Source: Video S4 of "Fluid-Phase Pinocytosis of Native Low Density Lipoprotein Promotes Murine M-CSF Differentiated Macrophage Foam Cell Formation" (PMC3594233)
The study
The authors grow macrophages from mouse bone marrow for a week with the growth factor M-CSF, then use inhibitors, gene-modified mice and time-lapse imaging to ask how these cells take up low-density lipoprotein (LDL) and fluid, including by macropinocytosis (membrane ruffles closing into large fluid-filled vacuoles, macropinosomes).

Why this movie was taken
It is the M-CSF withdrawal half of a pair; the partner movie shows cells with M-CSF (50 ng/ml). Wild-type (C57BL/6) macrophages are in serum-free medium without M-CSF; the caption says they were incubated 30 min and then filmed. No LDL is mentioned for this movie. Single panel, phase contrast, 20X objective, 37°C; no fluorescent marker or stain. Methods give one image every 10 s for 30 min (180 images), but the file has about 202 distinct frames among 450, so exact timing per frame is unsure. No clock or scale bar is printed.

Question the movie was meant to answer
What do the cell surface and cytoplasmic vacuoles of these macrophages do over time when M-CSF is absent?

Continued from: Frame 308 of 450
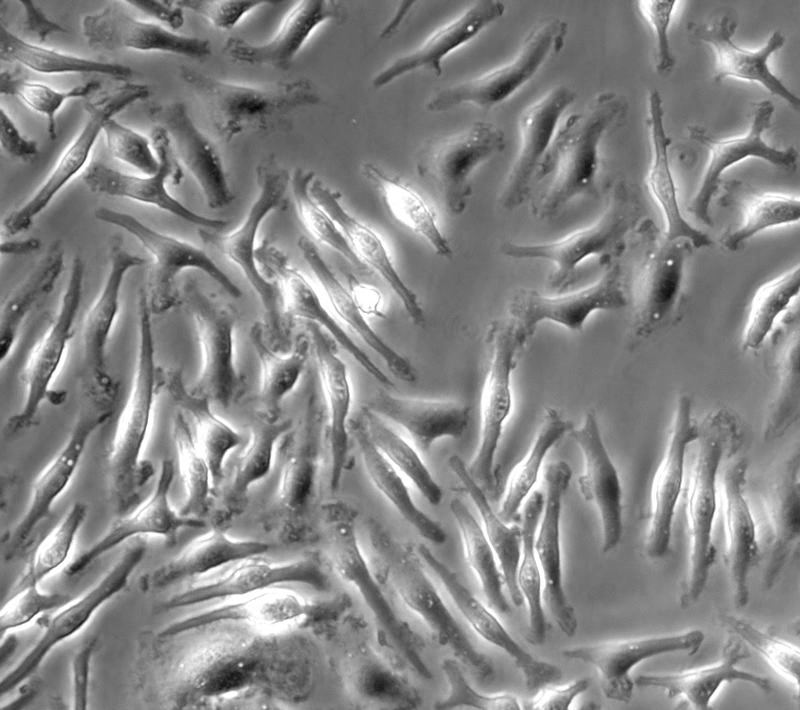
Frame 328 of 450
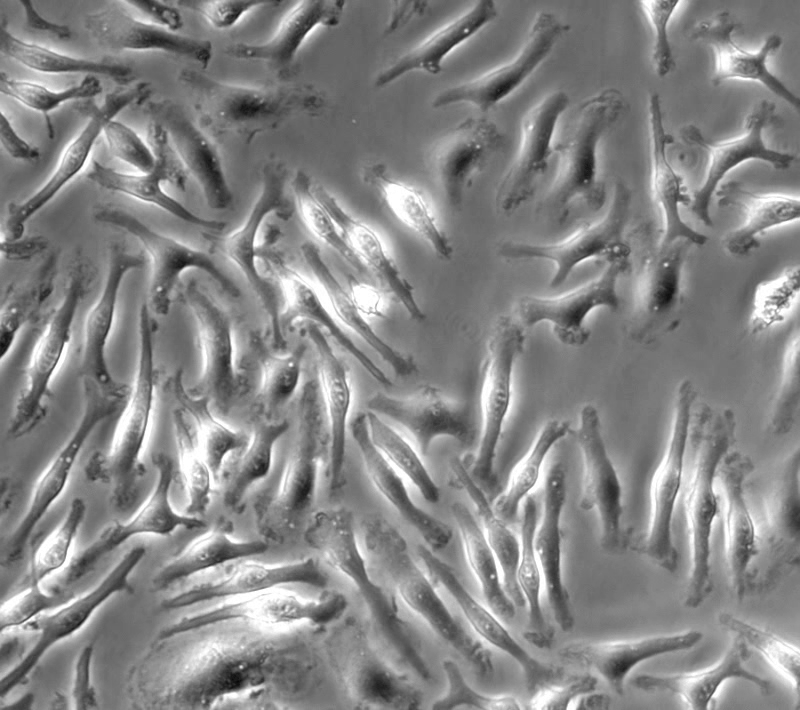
The macrophages keep ruffling and forming small vesicles, but one cell departs from this basal behaviour. At the edge of the field, a bright, elongated cell becomes lumpy, then within about a minute shortens into a rounded, strongly blebbed body, leaving thin retraction fibres. This probably reflects actomyosin contraction pushing membrane off the cortex, as in early apoptosis. M-CSF is a survival factor, but its loss usually takes many hours to kill macrophages, so one cell cannot be blamed on withdrawal; injury or detachment is also possible.

Elsewhere, a small cell in the crowded region pulls in a looped fold, and a bright vesicle appears just beneath it within about 10 s and persists. The three-armed cell by the open area ruffles at one end, and a pale, round body takes shape within those folds. In the upper neighbour of the long spindle, the round vesicle stays as surrounding folds flatten.

Older vesicles fade unevenly: the broad cell's spot drops to about a third of its contrast, while its spindle neighbour's only weakens. That difference favours shrinkage over a field-wide focus change. The long spindle's lower ruffle diminishes on one flank as a folded lobe grows on the other. Large lucent vacuoles still do not accumulate.

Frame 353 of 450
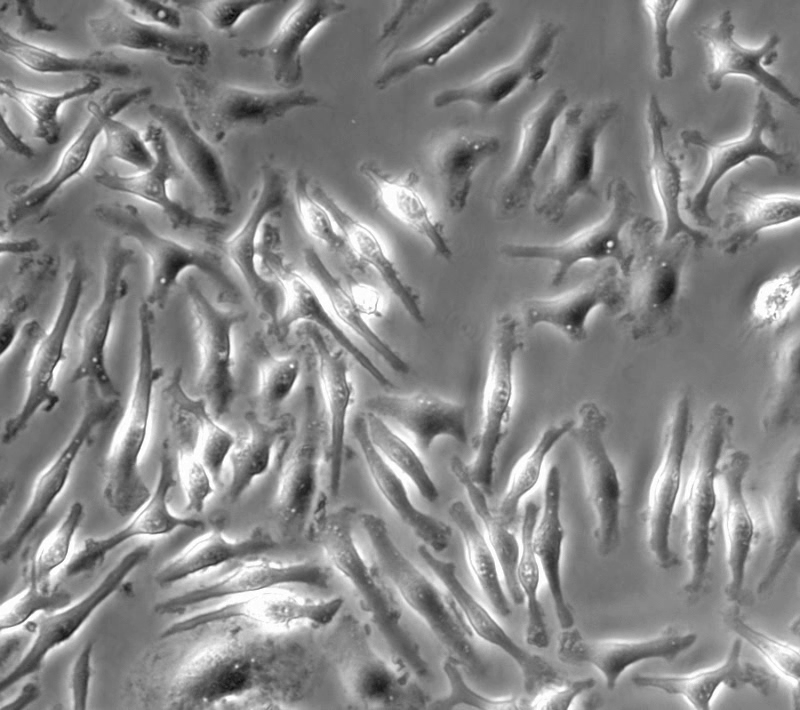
The macrophages now give the clearest macropinosome candidate of the movie. In the three-armed cell by the open area, the pale, round body enclosed by ruffles at one end enlarges among the dark folds. As those folds retract, it is left free inside the cell, moves inward by about one of its own widths and becomes strongly phase-bright, then holds its place. A lucent vesicle emerging from within its parent ruffle is hard to explain as an older endosome, though the membrane seal is still not resolved.

In the crowded region, the long spindle's upper neighbour carries its round vesicle up the process toward the body and gains at least one more after a dark fold appears on its flank, so transport does follow some closures.

The long spindle merges its two ruffled lobes into one folded fan, which then flattens into a smoother lamella. Actin assembly has probably shifted from lifting membrane to spreading it along the substrate. On the neighbouring spindle, a dark flank fold grows, curls and partly collapses.

The blebbed cell compacts further without respreading, consistent with dying or detaching. Large lucent vacuoles still do not accumulate.

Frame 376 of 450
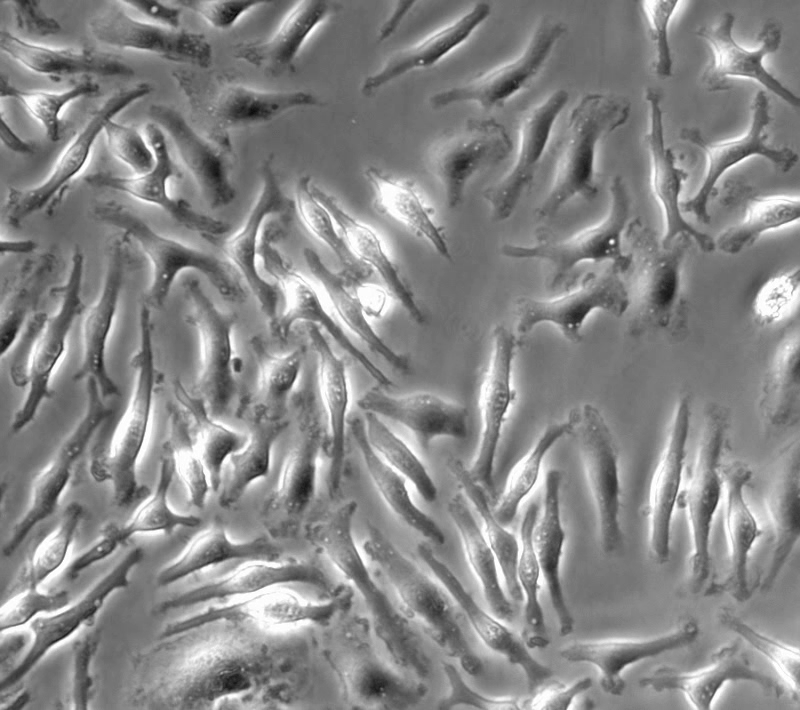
The macrophages return some flattened edges to ruffling, so the long spindle's switch to smooth spreading was brief. Its lower lamella darkens and fringes, folds then rise on one flank, and by the end they curl into a loop beside a narrower tip. A horizontal spindle near the lower edge tapers its formerly ruffled end while its opposite tip rolls a fold into a ring with a pale centre, a probable transfer of Rac-driven actin assembly between poles and another possible cup. In the open area, the triangular cell extends a ruffled lamella and the broad cell opens a sharply outlined upper fan.

The three-armed cell's vesicle persists throughout with little movement. It becomes slightly narrower but stays as bright, which fits early shrinkage of a macropinosome better than a loss of focus. Below the nucleus of its spread neighbour, a dark fold curls into a small ring late in this stretch; its fate is not yet visible. In the crowded region, bright points between two short cells soon disappear and leave no clear vacuole.

The blebbed cell remains rounded. Large lucent vacuoles still do not accumulate.

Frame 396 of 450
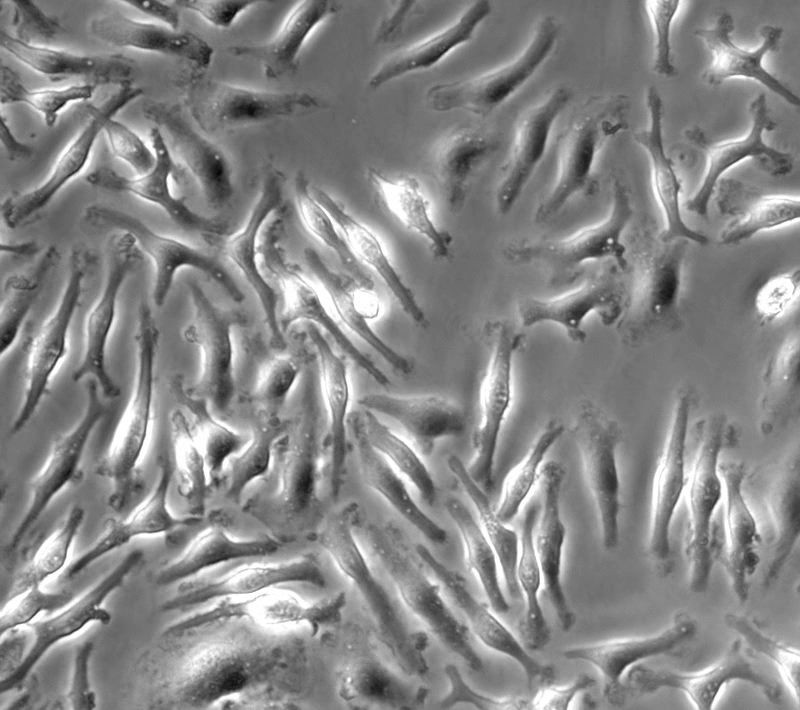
The macrophages bring two ring-like folds to completion as vesicles. At the tip of the horizontal spindle near the lower edge, the pale centre of the ring tightens into a bright, round vesicle that stays inside the tip while fresh folds rise and fall around it. In the spread cell by the open area, the small ring below the nucleus is replaced within about 20 s by a bright vesicle just inside the same place, which narrows and begins to weaken by the end. Both follow the order expected of macropinosome closure, though the sealing step is unresolved. The three-armed cell's older vesicle now fades by about a fifth, as a shrinking macropinosome might.

Ruffles still switch on and off locally. In the crowded region, the branched cell raises a fold along one arm that curls into a loop and then shrinks to a small fringe; the bright spot in that arm was already there, so this fold is not its source. The long spindle's lower loop also shrinks, while the short, bright cell pushes out a ruffled process. The broad cell's wide fan collapses to a dark fold.

The blebbed cell stays rounded, and large vacuoles do not accumulate.

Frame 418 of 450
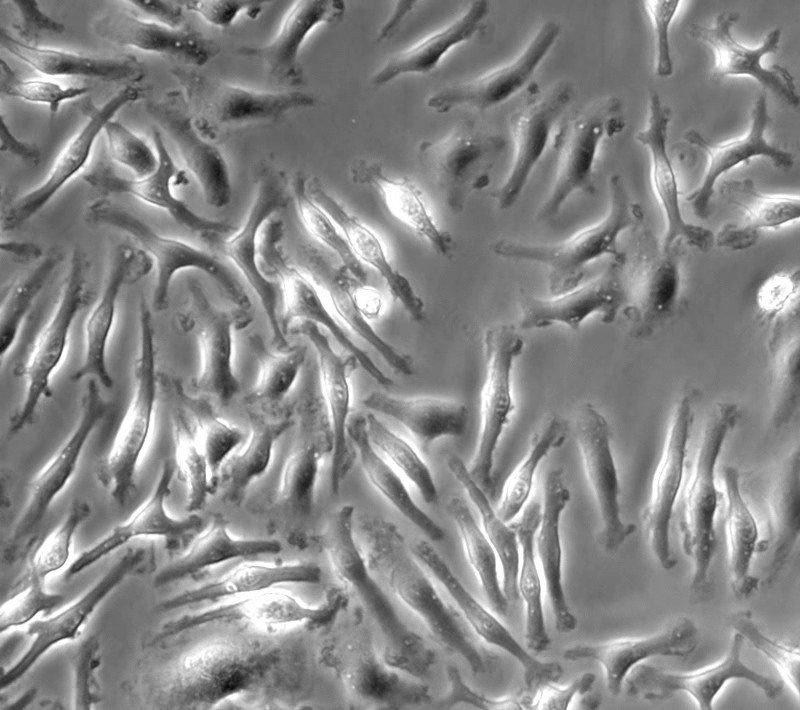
The macrophages produce several fold-to-vesicle sequences close together, so small-scale closure without M-CSF is clearly recurrent. In the broad cell by the open area, the collapsed fan's dark corner fold opens as a loop, and bright vesicles appear just inside it, first small and then as a distinct one beside the dark body. Its spindle neighbour gathers a folded crown, under which a chain of bright beads becomes distinct. A horizontal cell near the upper edge keeps one vesicle and gains a second as its dark end ruffle shrinks. In the crowded region, a spindle's ring-like fold disappears and bright spots then show in the adjacent body. The order fits small macropinosomes, but no sealing is resolved, and thinning of overlying folds could unmask some existing endosomes.

The vesicle at the horizontal spindle's tip near the lower edge persists under changing folds, while the three-armed cell's continues to fade.

Actin assembly is still being redistributed. The branched cell's body raises a dark knob, the triangular cell spreads a ruffled skirt with a dark knob on its flank, and the long spindle's fan folds and shrinks again. The blebbed cell stays rounded, and large lucent vacuoles still do not accumulate.

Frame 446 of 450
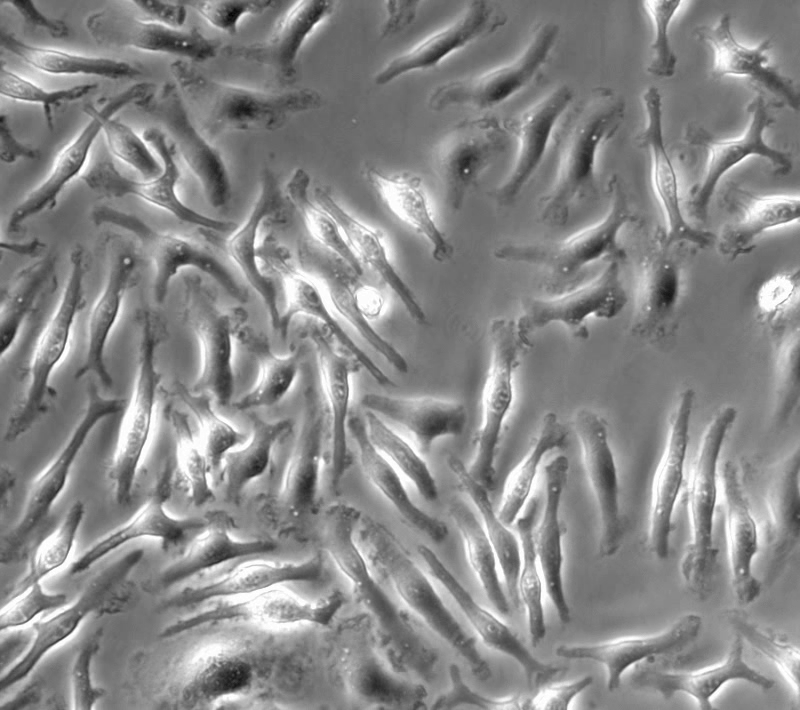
The macrophages end the movie as active as they began, still moving ruffles between sites and still forming small vesicles. By the open area, the triangular cell curls its dark flank knob into a ring; a bright spot appears inside the ring, and within about 20 s it is a free vesicle that moves inward and persists as the cell reshapes its skirt. In the spindle nearby, the chain of beads gives way in one image to a single bright vesicle that lasts, probably by fusion. The broad cell's vesicle also persists beside its dark body.

Other folds leave nothing visible: the short, bright cell curls dark, looped folds at its lower end and then loses them. The dark cell spreads a thin lower lamella dotted with bright points, which then breaks into irregular folds, and the broad cell gathers a looped fan at its lower tip. The blebbed cell stays rounded.

Without M-CSF, then, ruffling persists and some ruffles very probably close into small macropinosomes, but large lucent vacuoles never accumulate. That matches human macrophages, in which small macropinosomes form without M-CSF while large ones need it (PMC4823870). Fluid uptake is not measured here.

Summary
Macrophages push actin-rich ruffles from their margins. In other work, CSF1R signalling through PI3-kinase and Rac promotes ruffling and the closure of cups into macropinosomes. Without M-CSF, these cells kept ruffling throughout. The file holds 180 distinct images, which matches one every 10 s for 30 min, so each frame is about 4 s.

Most tip folds curled and collapsed with no visible product, but small phase-bright vesicles followed some folds from the first minutes: in a triangular cell at about 1.5 min (frames 16–23), and in a cell's leg at about 5 min (frames 63–91), where the vesicle then moved inward. Some edges spread as flat lamellae by about 8 min (frame 121) and withdrew by 10 min (frame 151). Fold-to-vesicle sequences recurred to the end; the clearest came near 13 min (concentric folds on a spread cell, frames 186–203), 18–20 min (a coiled tip, frames 271–308) and 22 min (a ruffled arm, frames 326–346). Vesicles lasted minutes, narrowed or dimmed, and did not build up. One cell rounded and blebbed from about 21 min (frames 311–328) and did not respread. Activity had not declined by the end (frame 446). What sustains it is not shown; in human macrophages, calcium-sensing receptors drive such basal ruffling (PMC4823870).

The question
Without M-CSF, the surface stays active: ruffles form, curl, flatten and move between sites (frames 23, 121, 183, 286 and 446). The cytoplasm contains a few small bright vesicles at a time, several of which emerge from or just behind a closing fold (frames 23, 73, 203, 308, 336, 381 and 433). Large phase-lucent vacuoles do not accumulate (compare frames 1, 258 and 446).

In the partner movie with M-CSF, many cells already hold several bright, round vacuoles at the first image, some visibly larger than any here, and still do at the end. Withdrawal therefore appears to limit the number and size of vacuoles more than ruffling itself, although these are different fields. In human macrophages, too, small macropinosomes form without M-CSF while large ones need it (PMC4823870). The membrane seal is not resolved at 20X, some spots could be existing endosomes, and fluid or LDL uptake is not measured.

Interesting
1. Ruffling moves between opposite poles of a cell, as in the long spindle (frames 233–286), with little net movement. The poles may compete for limited Rac activators or actin. I am confident of the alternation in some cells, but the mechanism is a guess. A Rac activity biosensor, with local photoactivation of Rac at one pole, could test it.

2. Small vesicles arise inside or beside coiling folds (frames 271–308, 326–346 and 418–433); some move inward, and beads are sometimes replaced by one brighter vesicle (frames 298–303 and 418–421), as fusion would do. I am fairly confident that these are vesicles born from ruffles, less so of fusion. Fluorescent dextran with a membrane marker at higher magnification, with and without PI3-kinase or calcium-sensing-receptor inhibition, would test this.

3. One edge cell contracted and blebbed within about a minute (frames 311–328) and stayed rounded. This could be early death or detachment. I am sure of the shape change, not its cause. Annexin V and caspase reporters over many hours, with and without M-CSF, would show whether withdrawal raises its frequency.

